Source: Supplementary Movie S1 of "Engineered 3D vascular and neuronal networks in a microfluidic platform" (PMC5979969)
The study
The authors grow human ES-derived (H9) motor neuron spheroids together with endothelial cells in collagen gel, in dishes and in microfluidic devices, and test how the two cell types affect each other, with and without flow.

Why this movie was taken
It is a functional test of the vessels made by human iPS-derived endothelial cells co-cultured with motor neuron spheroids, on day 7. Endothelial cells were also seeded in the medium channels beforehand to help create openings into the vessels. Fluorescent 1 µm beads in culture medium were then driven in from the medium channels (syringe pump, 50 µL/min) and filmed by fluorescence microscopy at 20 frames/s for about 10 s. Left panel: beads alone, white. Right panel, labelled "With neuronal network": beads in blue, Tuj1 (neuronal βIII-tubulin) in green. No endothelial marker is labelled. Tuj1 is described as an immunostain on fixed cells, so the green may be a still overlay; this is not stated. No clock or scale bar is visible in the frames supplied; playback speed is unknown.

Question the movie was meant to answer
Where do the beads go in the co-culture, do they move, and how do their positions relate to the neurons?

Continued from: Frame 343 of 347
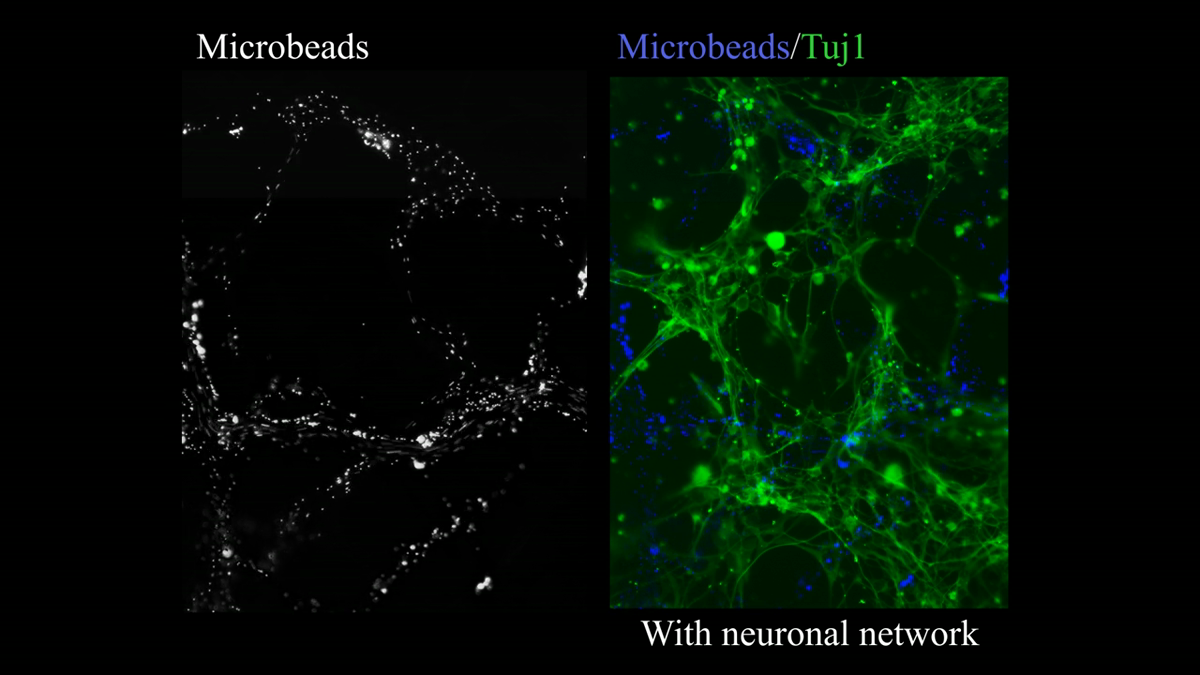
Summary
Endothelial cells in the co-culture have formed hollow, connected tubes that carry pumped medium, although they are unlabelled and only the beads reveal their lumens. From frames 103 to 343, beads streamed one way along a wide trunk, down its left-hand limb and across the field, while the surrounding gel stayed nearly bead-free. A thin link carried beads upward into an upper vessel throughout (direction visible from frames 103–126). They sped up roughly threefold in its constriction and slowed where it widened (frames 174, 243, 273, 343). Gaps in the link refilled, so they reflected bead arrival rather than closure (frames 261–273, 336–343). A left branch also fed the upper vessel throughout, and that vessel drained down its right-hand arm and out through a second arm. A lower branch probably passed over or under the trunk to supply the link (frames 186–223, 298, 324). A lower-right vessel crept very slowly toward the trunk. Clumps stayed fixed, and Tuj1 did not change. Times are frame numbers because playback speed is unknown. The footage holds only 81 distinct images, each shown for two to five frames, which would be about 4 s if they are consecutive exposures at 20 frames/s.

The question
The movie answers this partly. It shows clearly that beads move, and that they keep to narrow branching paths consistent with perfused endothelial lumens (frames 126, 148, 208, 273, 343). Some stay stuck or trapped, and flow differs greatly between branches.

It answers less about the neurons. Bead paths cross and locally overlap the Tuj1 mesh, but overall they neither follow nor avoid it: bright Tuj1 lies on bead paths slightly less often than chance, within the range given by shifting one pattern over the other, and about 70% of it lies off them. The two networks therefore share the same region and interweave in projection. Contact in depth, guidance or neuronal response cannot be judged, because Tuj1 is a still overlay. In another chip co-culture, neurons supported vessel formation partly through direct cell contact (PMC10265920), but this movie cannot test that. Without an endothelial label or a neuron-free control, vessel walls and any neuronal effect remain inferred.

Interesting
1. Crossing without mixing. Individual bright beads from the lower branch cut through the trunk's band without being swept along (frames 198–208, 291–298), and one was followed on to the foot of the link (frame 223). Tubes may be stacked and separately supplied. I am fairly confident. Confocal imaging of CD31-stained walls, or dyeing one inlet, would test it.

2. A fixed constriction. Beads speed up and slow at the same places in the link (frames 103–343), so its lumen is probably narrow there. I am confident of the speed pattern, but not of its cause, which could be immature endothelium or compression by neighbouring cells or neurites. Lumen staining with Tuj1 in 3D, then days of continued flow, would show the cause and whether it remodels.

3. Where beads get caught. Many beads and clumps stay fixed beside moving ones throughout. One bead crept along the left feeder and stopped beside two fixed beads (frames 105–171), and a pair crept down a thin spur to a lower-right clump (frames 246–333). This suggests adhesion, uptake or trapping in narrow ends; I am sure of the arrests, but not of why. Coated beads, uptake inhibitors and confocal sections would separate these.

